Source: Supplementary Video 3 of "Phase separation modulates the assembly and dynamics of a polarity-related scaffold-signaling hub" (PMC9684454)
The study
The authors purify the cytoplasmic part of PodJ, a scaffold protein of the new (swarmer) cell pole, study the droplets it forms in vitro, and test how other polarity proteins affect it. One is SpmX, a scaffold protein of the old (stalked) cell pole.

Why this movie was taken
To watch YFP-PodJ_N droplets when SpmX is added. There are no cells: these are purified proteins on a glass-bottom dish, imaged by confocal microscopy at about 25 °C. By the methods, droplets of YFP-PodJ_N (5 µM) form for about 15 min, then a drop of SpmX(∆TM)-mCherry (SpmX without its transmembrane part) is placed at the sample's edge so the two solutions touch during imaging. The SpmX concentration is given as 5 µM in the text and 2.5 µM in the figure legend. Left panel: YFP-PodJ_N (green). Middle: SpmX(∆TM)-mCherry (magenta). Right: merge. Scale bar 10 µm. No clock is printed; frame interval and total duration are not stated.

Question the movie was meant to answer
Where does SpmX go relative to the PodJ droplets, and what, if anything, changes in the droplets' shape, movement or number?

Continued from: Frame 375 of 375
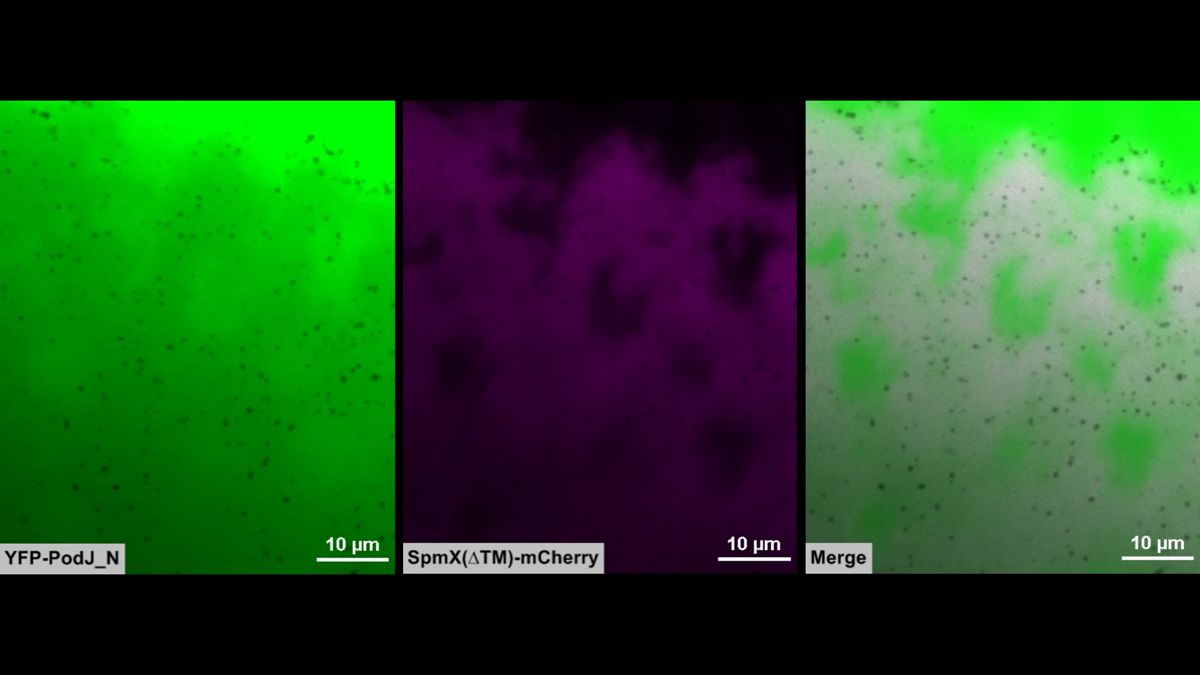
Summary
Purified PodJ_N forms liquid-like droplets by self-association, and SpmX binds their surfaces and assembles with PodJ_N between them. At frame 1 the droplets are smooth, most are round, and SpmX is undetectable. Faint SpmX rims spread from one side and reach the whole field by about frame 36, while oval droplets round up. By frame 96 rims are bright, and branched clusters carrying both proteins fill the spaces between, probably built from dilute PodJ_N. From about frame 96 to 240 these clusters brighten in place and form a nearly continuous seam along their PodJ_N-rich edge, with further growth deep on the SpmX side. Droplet sections narrow together from about frame 48 to 215, then widen again to about frame 316. The focal plane probably rose toward the droplet tops and then sank toward the glass, although compaction followed by swelling is not excluded. Large interiors stay SpmX-poor, and an elongated droplet pair fails to round. By frame 375 the view likely lies in a film at the glass, so the vanished droplets cannot be called dissolved.

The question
The movie answers this partly. Location is clear: SpmX gathers at droplet surfaces and in branched co-assemblies, and is largely excluded from large interiors (frames 36-316; centres are SpmX-poorest near 306-316). Shape changes too: surfaces become rough and some droplets become linked by clusters. Droplets drift and fuse early but mostly hold position once the network forms, so movement probably slows. Large droplets persist while small co-assemblies multiply and then join; total droplet number is uncertain because droplets drift and change focus. Slowed fusion rests mainly on the elongated pair, nearly twice as long as wide at frame 72 and still two-lobed at about frame 298. In the paper's companion fusion movie of YFP-PodJ_N alone, touching droplets become nearly round within about 30-40 recorded frames; here the pair is still elongated after about 90. Without time stamps or a matched no-SpmX control this is suggestive, and fluidity is untested without bleaching. A later paper describes SpmX as disassembling PodJ condensates (PMC10790692). This movie neither shows that nor rules it out, and frames after about 320 cannot settle droplet fate.

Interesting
First, PodJ_N and SpmX form two kinds of assembly side by side: coated droplets and branched clusters. The mixing ratio may decide which forms. I am confident that both exist, less so of the cause. Titrating the two proteins and bleaching each assembly would test composition and mobility.

Second, SpmX stays at the rim of large droplets throughout the interpretable frames, and the widest late sections show the emptiest centres. A crosslinked shell may block its own entry, or dense PodJ_N may exclude SpmX. The rim is firm; the mechanism is a guess. Mixing SpmX in before droplets form, or following an inert tracer of similar size, would separate these.

Third, the elongated pair joins yet does not round over hundreds of frames. SpmX may stiffen the surface or the interior, which in cells could hinder PodJ remodelling as SpmX accumulates at the pole; if SpmX instead helps take PodJ assemblies apart, a shell and co-clusters that draw off PodJ could be early steps. My confidence is moderate for the arrest and low for either cellular role. Controlled fusion with and without SpmX, imaging full droplet volumes to see whether PodJ leaves them, and interface mutants in cells would test this.

